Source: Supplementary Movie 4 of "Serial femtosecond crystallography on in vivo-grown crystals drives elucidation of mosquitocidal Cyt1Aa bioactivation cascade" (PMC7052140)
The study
The authors study Cyt1Aa, a protein toxin that the bacterium Bacillus thuringiensis israelensis makes as tiny crystals. They solve its structure, make point mutants, and test how the toxin acts on artificial membranes and on cultured insect and mammalian cells.

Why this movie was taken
It is part of the tests on living cells. An adherent NIH 3T3 mouse fibroblast is exposed at the same time to 400 nM activated (protease-cut) wild-type Cyt1Aa and to FITC-dextran of 1.4 nm radius. Green is the FITC-dextran, a fluorescent sugar polymer added to the bathing solution; no label for the cell itself is described. Laser scanning confocal microscope, one panel. The printed clock runs from 00 h 00 min to 00 h 24 min (the methods mention about 20 min of imaging). No scale bar is visible in the frames supplied. A matching movie shows an NIH cell with the dextran only, as control.

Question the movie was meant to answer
With the toxin present, do the distribution of the green dextran and the appearance of the cell change over time, and if so, how and when?

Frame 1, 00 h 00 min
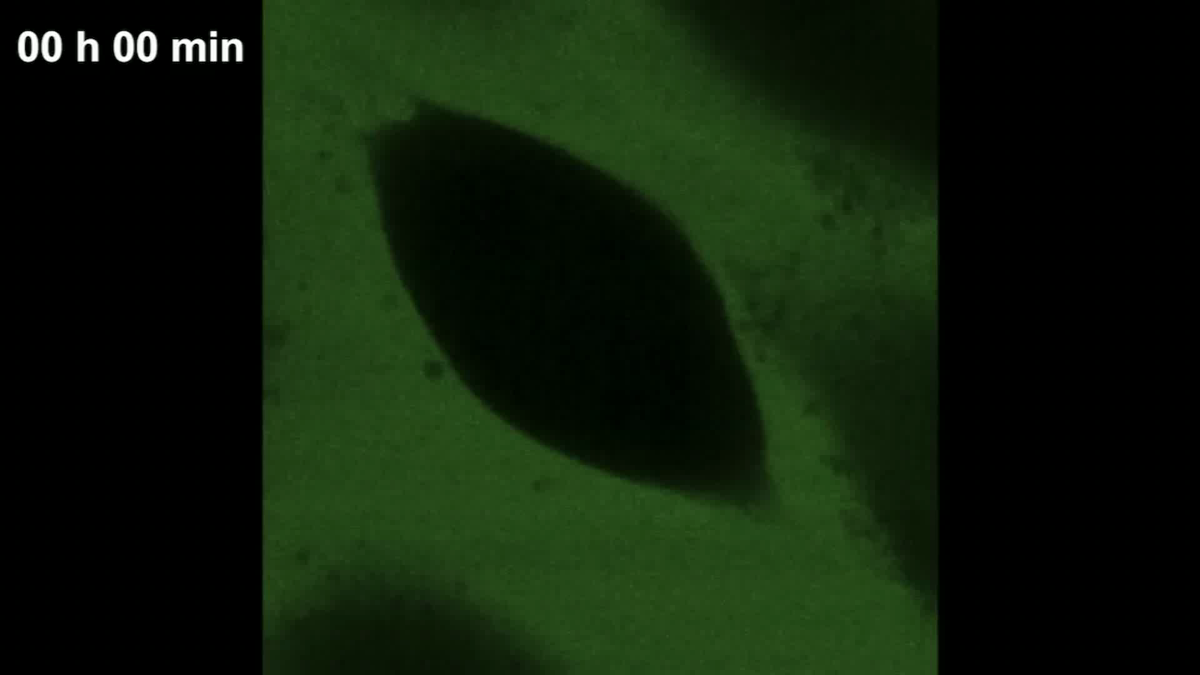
The plasma membrane of this mouse fibroblast is the barrier under test: a lipid bilayer that keeps large hydrophilic molecules out while pumps and channels hold the ion gradients that set cell volume. FITC-dextran, a sugar polymer of 1.4 nm radius, cannot cross an intact bilayer, and endocytosis would deliver it only slowly and in small vesicles. Activated Cyt1Aa is the challenge. Other work shows that Cyt toxins bind membrane lipids directly and insert, but whether they form defined pores or break up the bilayer like a detergent is debated. Entry of dextran into the cytosol would report lesions wide enough to pass it; swelling or blebbing would point to ion and water imbalance, which much smaller leaks can cause.

At time zero the membrane is still sealed to the tracer. Dextran fills the medium fairly evenly, and the cell excludes it throughout, with a sharp, smooth boundary and no internal puncta. The cell is spindle-shaped with tapered ends, as expected of an adherent fibroblast under tension, and it shows no blebs. The blurred dark regions nearby are probably neighbouring cells, also excluding dextran. Because the cell itself is unlabelled, its nucleus and organelles cannot be distinguished, and toxin binding may already have begun unseen.

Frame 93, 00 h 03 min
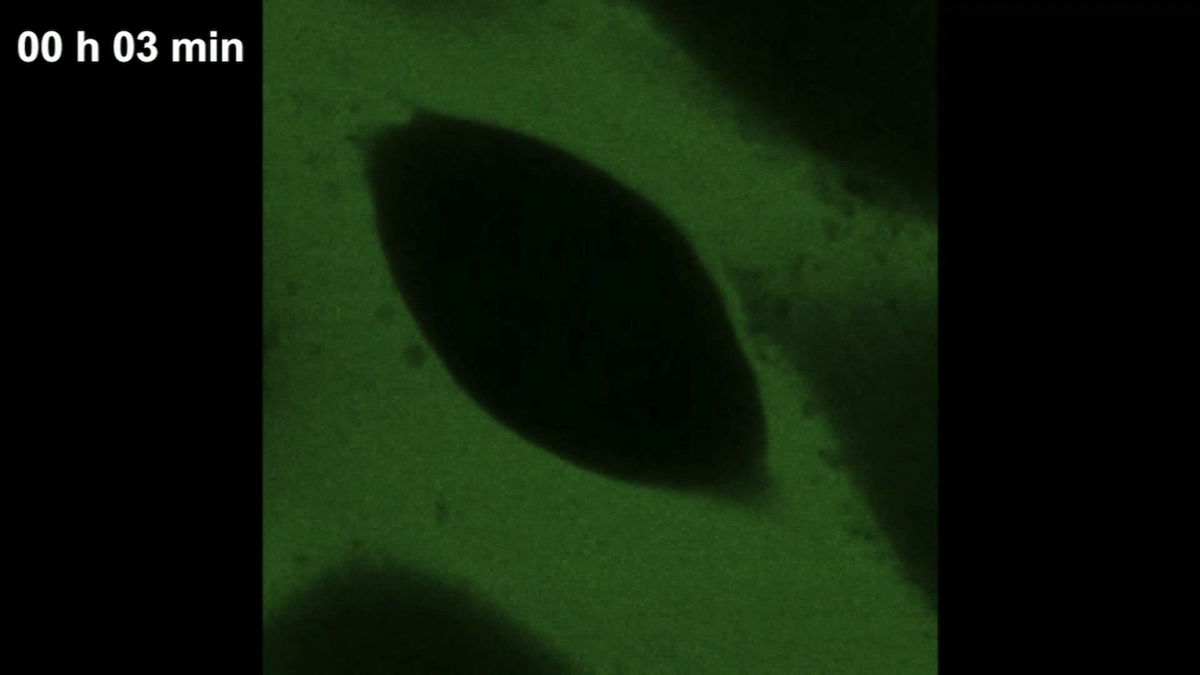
The fibroblast's membrane still holds back dextran after three minutes with the toxin. The cytosol stays as dark as at the start, with no diffuse rise, no local plume at the edge and no bright puncta. Any lesions present must therefore be too narrow, too few or too short-lived to admit a detectable amount of this 1.4 nm-radius polymer. Cyt1Aa is probably still binding and gathering on the lipid surface, though this tracer cannot show that step, and small ion leaks would also go unseen.

The cell keeps its spindle form and shows no blebs. Its outline becomes very slightly shorter and fuller, mainly along the flank near its lower tapered end, and the blurred neighbours also look marginally broader. This could be the first water uptake through an ion leak, but ordinary edge movement or a small focus drift would look the same, so swelling is not yet established.

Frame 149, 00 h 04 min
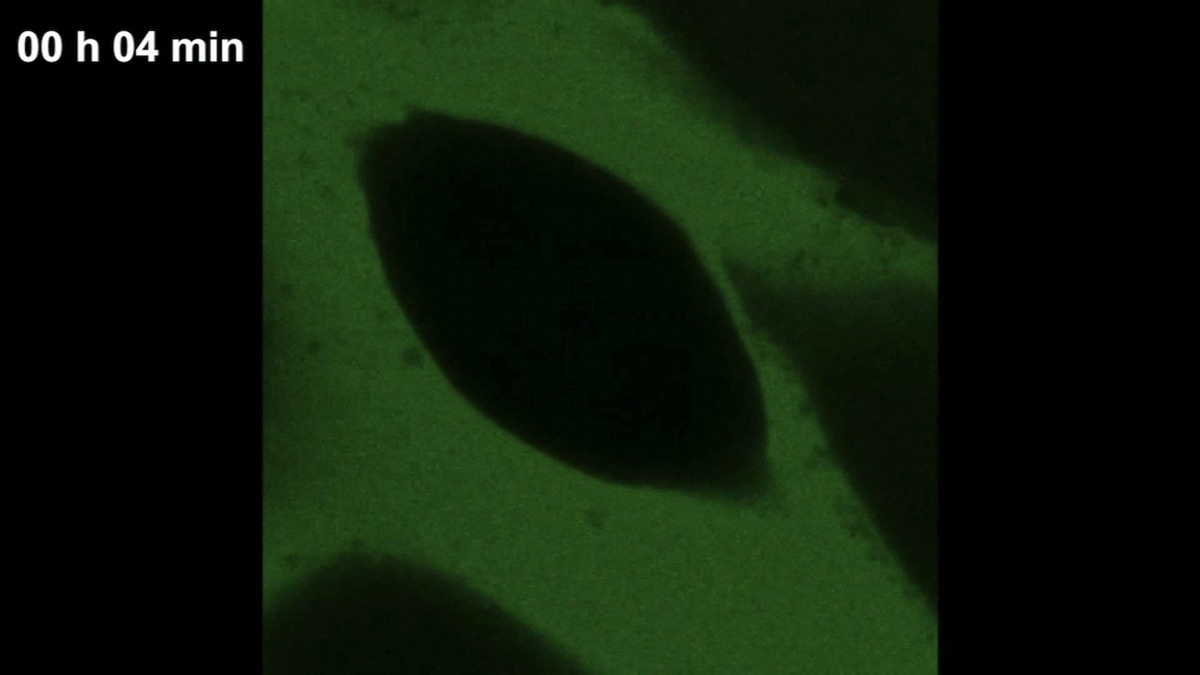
The fibroblast's membrane still excludes dextran at nearly five minutes: its cytosol stays uniformly dark, with no plume at its edge and no puncta. The neighbour beyond its upper flank gives the first hint of entry. From about four minutes its nearly black interior rises faintly but evenly, to roughly 8% of the way to the bath's level, while the other cells stay flat or darken. A rise spread through one whole cell and absent from the others fits a slow leak through its plasma membrane better than focus drift, though so faint a signal is not proof on its own.

The other neighbours displace more dextran from the imaged plane, gradually rather than in a jump: the cell beside the fibroblast's long flank becomes darker and better defined, and the one beyond the lower flank spreads slightly outward. The fibroblast itself broadens by only about 2%, the fine projections at its upper tip become less distinct, and it forms no blebs. Several cells enlarging together would fit early osmotic swelling, probably through toxin-induced leaks that pass ions and water but not dextran. A slow focus shift toward the cells' broader bases could give much the same picture, so swelling remains unproven.

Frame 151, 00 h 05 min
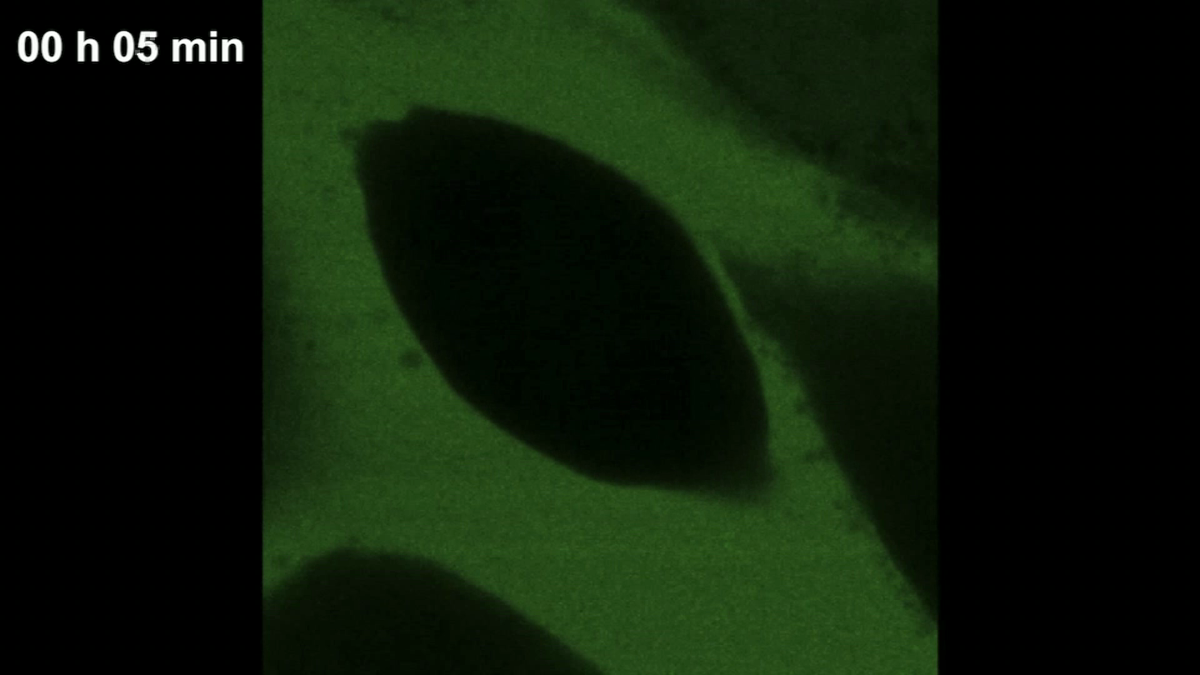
The first membrane clearly open to dextran belongs to the neighbour beyond the fibroblast's upper flank, and not to the fibroblast itself. That cell had been brightening faintly for about a minute; its interior now stands at about a third of the bath's level, diffuse throughout, and its border loses contrast with the medium. A spread-out rise without bright puncta fits entry into the cytosol through membrane lesions better than endocytosis. Darker specks remaining inside are probably organelles that still exclude the tracer. The other cells stay dark, which argues against focus drift as the whole cause.

The apparent suddenness is not biological evidence of a rupture. All the cells step forward together here, the fibroblast by a slight broadening and a shadow at the field's edge, probably another cell, by darkening, so the recording most likely pauses for around a minute that the clock does not count. The leak could have grown steadily during that pause.

The fibroblast still excludes dextran and forms no blebs. Cells sharing one bath thus seem to fail at different times, perhaps because they differ in bound toxin or membrane repair.

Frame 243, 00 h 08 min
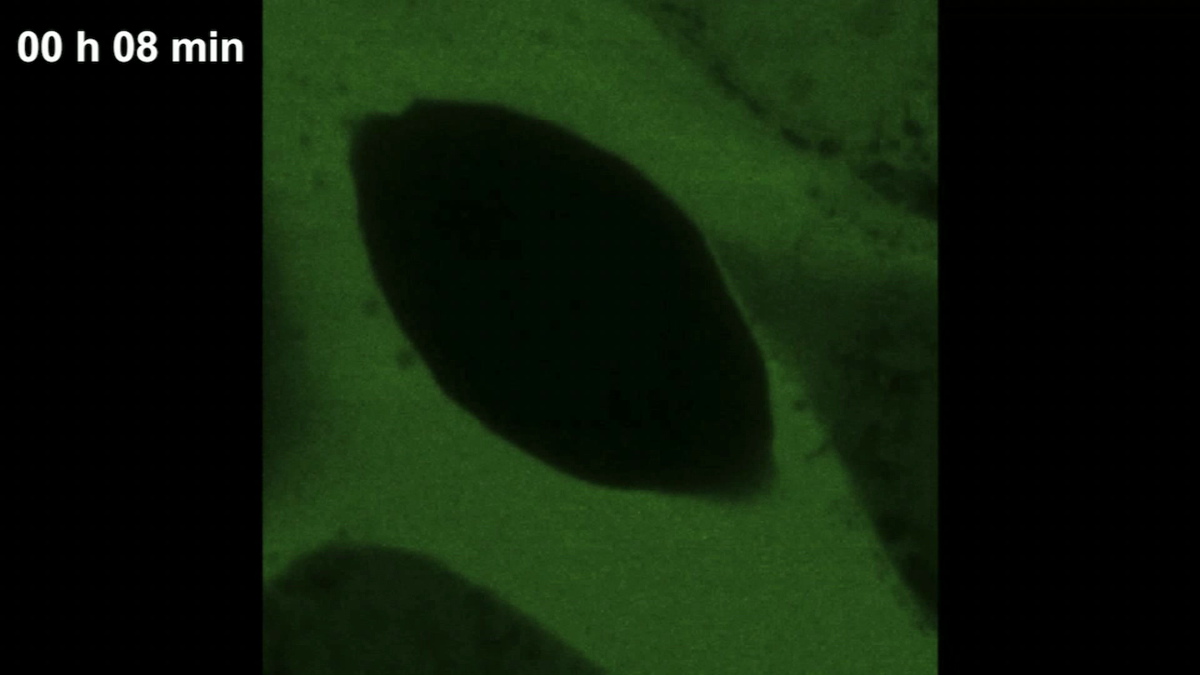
Plasma membranes are now failing in cell after cell. The neighbour beyond the fibroblast's upper flank keeps filling with dextran, reaching about three quarters of the bath's level. Dark granules, probably vesicles or organelles still sealed to dextran, stand out along its margin. That internal detail makes cytosolic entry more convincing than thinning or defocus. The cell along the long flank and the one beyond the lower flank both stay nearly black until close to seven minutes, then brighten diffusely side by side, to about a fifth and a quarter of the bath's level by eight. The gradual filling fits limited leakage through many small lesions better than one large rupture, though it cannot separate pores from detergent-like damage.

The central fibroblast still excludes dextran, so its membrane remains tight to this polymer. It broadens by about 7% across both flanks, narrowing the gap to its neighbour, and forms no blebs. Modest swelling through leaks too small for dextran would explain this. In the matching dextran-only movie the cell keeps its width over these minutes, but it broadens later, so broadening alone is not specific to the toxin, and a focus shift could also contribute.

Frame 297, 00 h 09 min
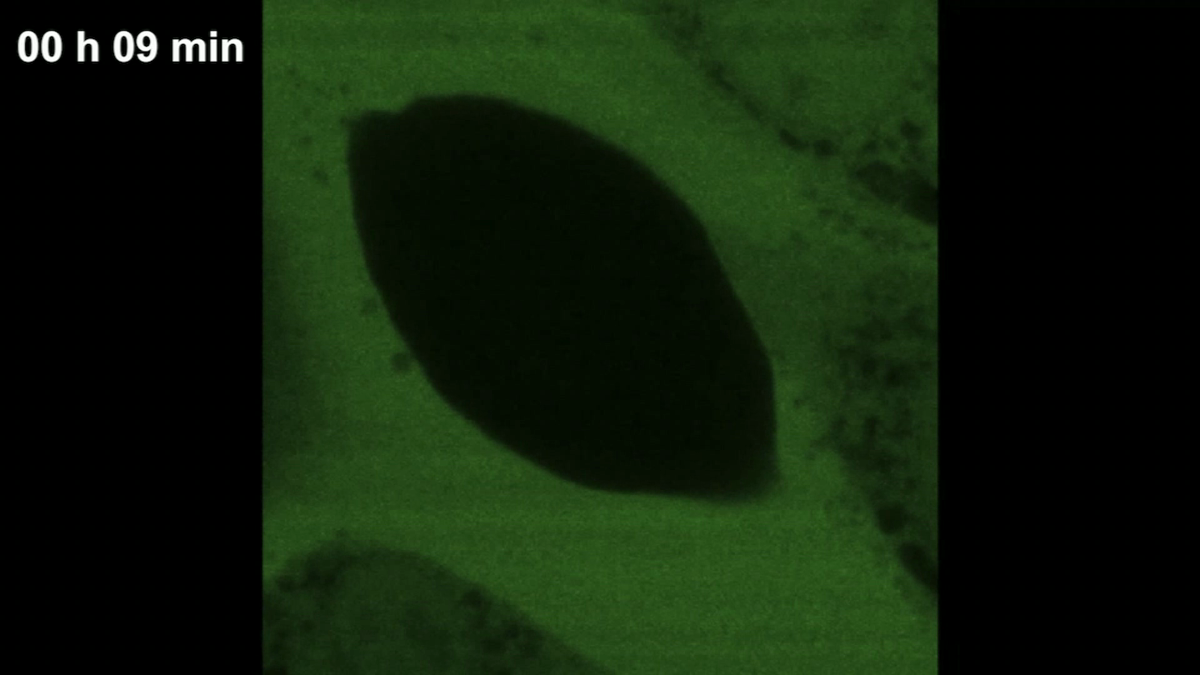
Three neighbours are now leaky to dextran to different degrees, while the central fibroblast still holds nearly all of it out. In the cell along the long flank, dextran keeps rising steadily over the minutes. Its part closest to the fibroblast almost merges with the medium, while the region farther in stays dimmer and crowded with dark bodies. These are probably organelles or vesicles whose own membranes still exclude the tracer, so the toxin seems to have breached the plasma membrane without opening every internal compartment. The neighbour beyond the lower flank keeps pace and is slightly ahead, at about half the bath's level: its interior brightens diffusely and dark granules emerge along its margin. The first cell to leak now rises more slowly, as expected when dextran inside approaches the level outside.

The fibroblast broadens by a further 4 to 5%, on both flanks, consistent with continued slow swelling, and forms no blebs. Its interior creeps up evenly to about 5% of the bath's level. That is the direction slow entry would take, but it is too little to separate confidently from stray light.

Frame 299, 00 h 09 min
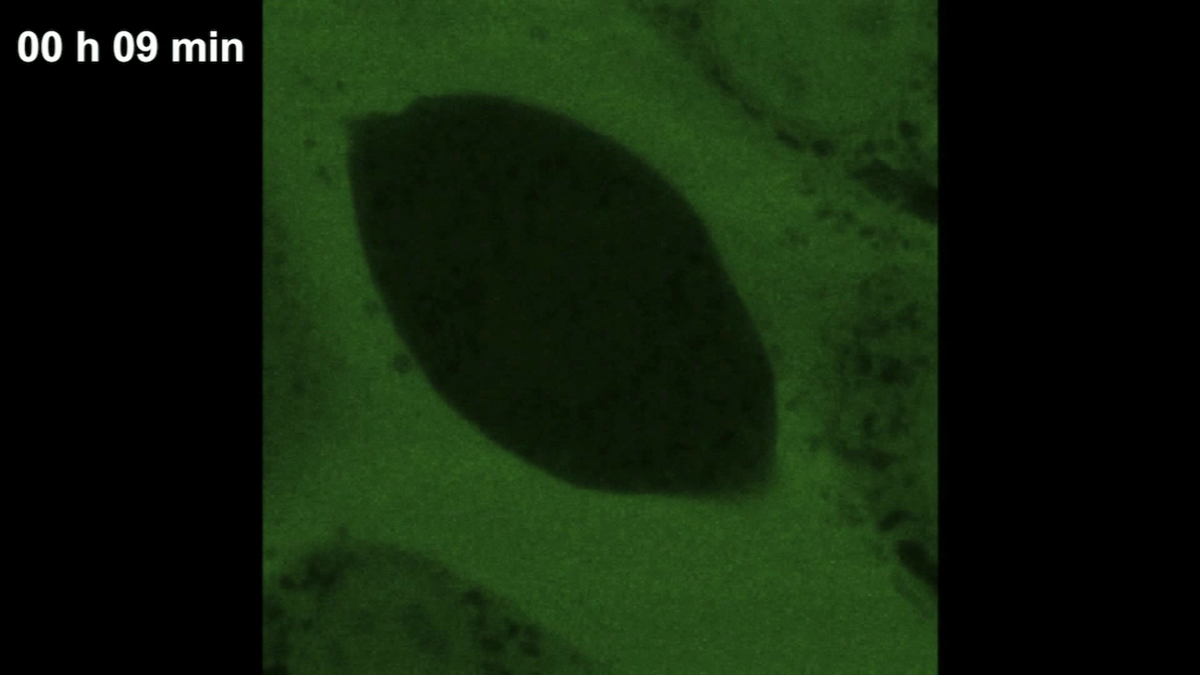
The central fibroblast's membrane has now let dextran through. Its cytosol goes from about 5% to about 22% of the bath's level, a diffuse signal with fine darker mottling that probably marks organelles the tracer cannot enter. This makes the slight earlier rise credible as the start of entry. The step looks instantaneous, but the leaky neighbours and the shadow at the field's edge brighten abruptly with it, so the recording most likely pauses here for up to about a minute that the clock does not count. The moment and speed at which leakage accelerated are therefore not recorded, and the jump is not evidence of a rupture.

The rise spans the whole cell with no plume at one edge. That fits many small lesions, but a polymer this small probably crosses cytosol within seconds, so a few local lesions could look the same. The outline barely changes and no blebs form, so the membrane becomes leaky without visible bursting.

In the cell beyond the upper flank, a smooth, rounded region free of granules stays filled almost to the medium's level. It is probably the nucleus, since dextran far below the roughly 9 nm pore diameter is expected to diffuse through nuclear pores [PMC11020410].

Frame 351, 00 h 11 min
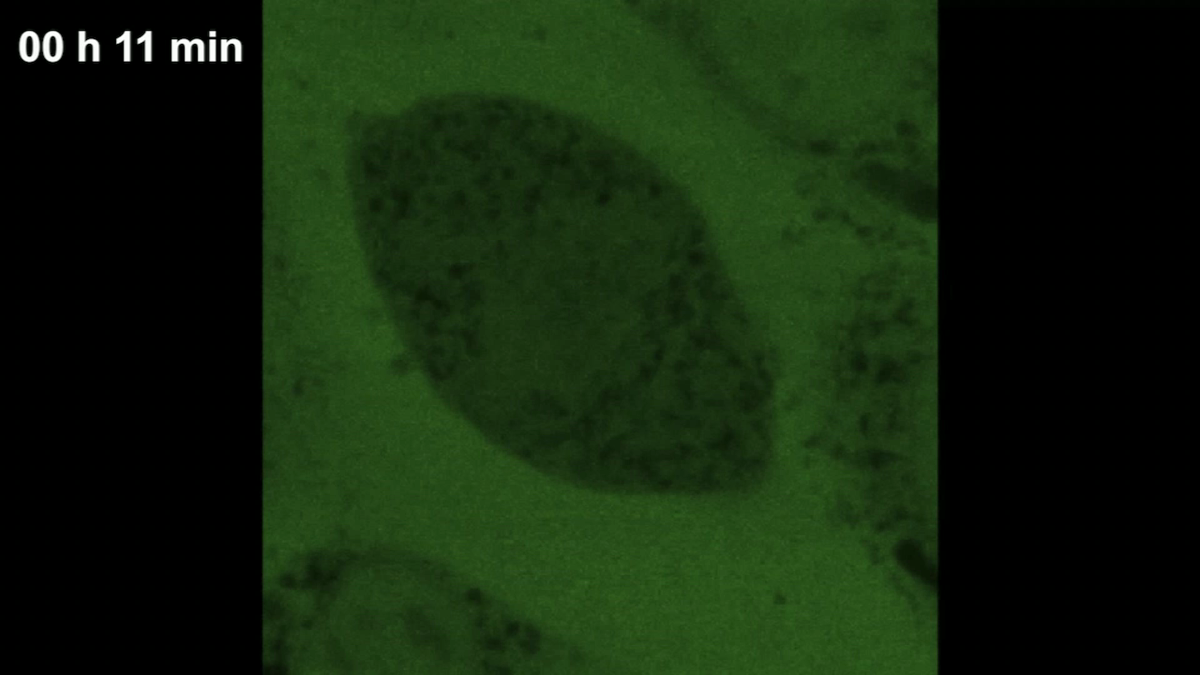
The fibroblast's plasma membrane is now clearly leaky: dextran fills its cytosol steadily over nearly two minutes without a jump, from about 22% to about 56% of the bath's level. Sustained entry argues that the toxin's lesions persist or keep accumulating faster than the cell repairs them. It does not tell discrete pores from detergent-like damage.

The incoming dextran outlines the cell's interior from within. Dark bodies crowd both ends and flanks, probably mitochondria, vesicles and other organelles still sealed to the tracer. A smooth central region without granules is probably the nucleus; it brightens along with the cytosol, so nuclear pores seem to pose little barrier. The neighbour beyond the lower flank shows a similar rounded region with a darker patch inside, perhaps a nucleolus, which supports this reading. The shadow at the field's edge, probably another cell out of focus, also fades, as it would if that cell were filling.

The fibroblast's outline barely changes and no blebs form. The earlier broadening, nearly a fifth of the cell's width, therefore slows to almost nothing once dextran enters, perhaps because the cortex resists it or small osmolytes also escape.

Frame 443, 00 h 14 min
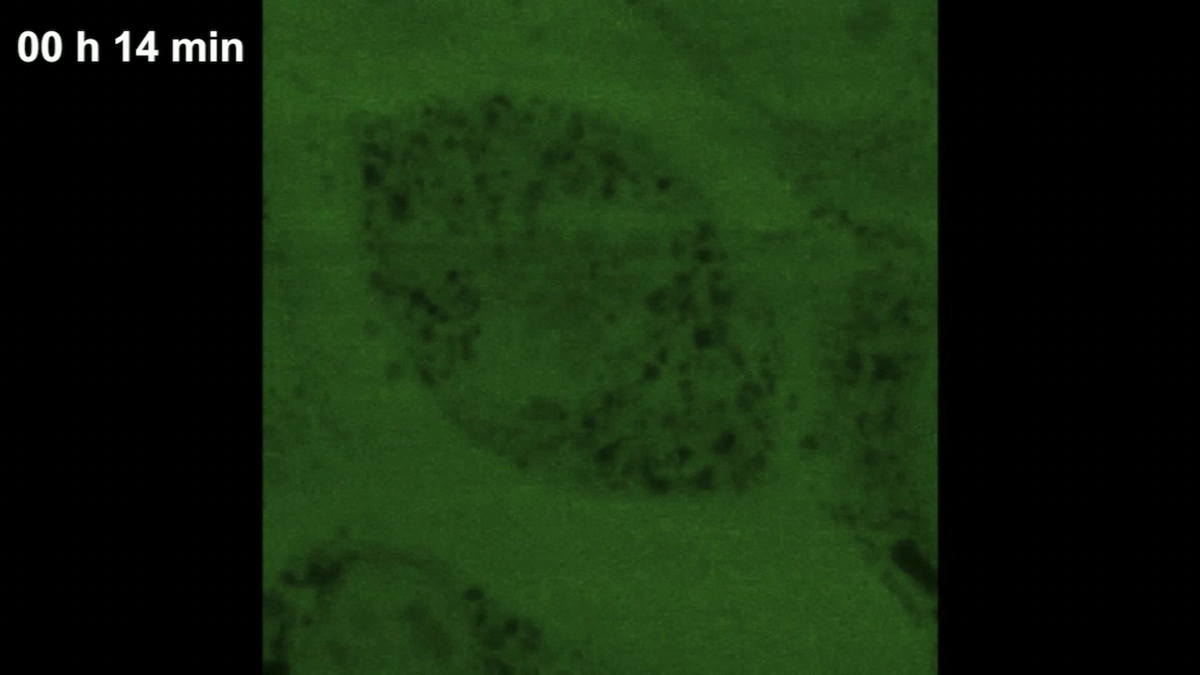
The fibroblast's cytosol is approaching equilibrium with the bath. Dextran rises quickly from eleven to about thirteen minutes, to some 70% of the bath's level, then more slowly, reaching nearly 80%, as the gradient driving entry shrinks. The cell edge, sharp while the membrane excluded the tracer, now separates only a small step in brightness, and the presumed nucleus fills along with the cytosol. Filling carried this far argues for long-lived lesions that outpace membrane repair, whether pores or detergent-like damage.

Organelles do not follow the plasma membrane: dark bodies remain in place at both ends and along the flanks, still sealed to dextran. The fine mottling at the lower end resolves into rounder, coarser bodies, perhaps mitochondria or vesicles swelling after ion balance is lost, although the brighter cytosol also makes them easier to see.

The cell keeps its outline without blebs or collapse, so the cortex and adhesions probably still hold its shape. In the neighbour region beyond the upper flank, a large elongated dark area fades, possibly another compartment or cell portion becoming permeable, or one leaving focus.

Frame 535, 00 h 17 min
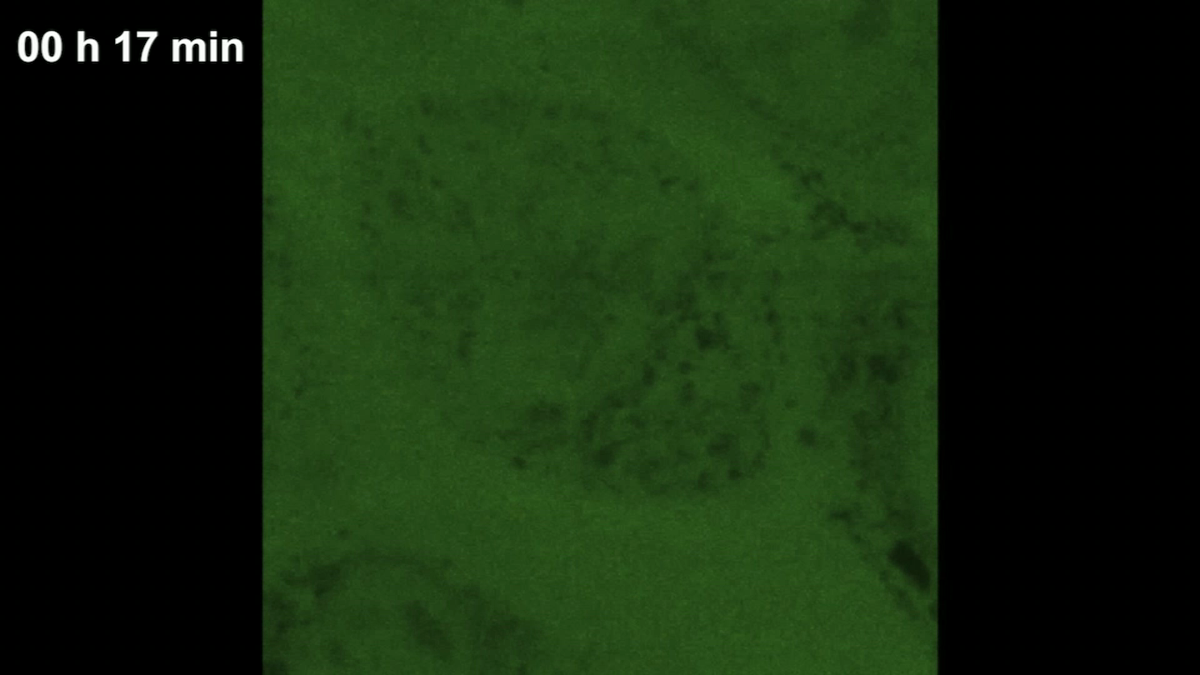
The fibroblast's cytosol comes close to equilibrium with the bath. Dextran inside is at about 84% of the outside level by sixteen minutes and 87% by the end, so the plasma membrane marks only a faint boundary, and the presumed nucleus keeps irregular dimmer patches at its centre, perhaps nucleoli or dense chromatin that leave less room for the tracer.

The organelles' dark profiles fade from about sixteen minutes, strongly at the upper end and beside the nucleus, less at the lower end. Their membranes may be failing late, or they may be dispersing. However, the granules in the neighbours beyond the lower flank and along the long flank fade over the same minutes, although those cells had leaked earlier, while a row of dots beside the fibroblast grows sharper. The focal plane shifting, or the cells sinking together, explains this pattern best, so organelle permeabilization is not established.

A blurred round body that excludes dextran drifts through the gap between the fibroblast and the lower-flank neighbour from about fifteen minutes, most plainly near sixteen. It is not seen leaving the fibroblast. No blebs form and the faint outline stays in place, so the cell has neither burst nor detached.

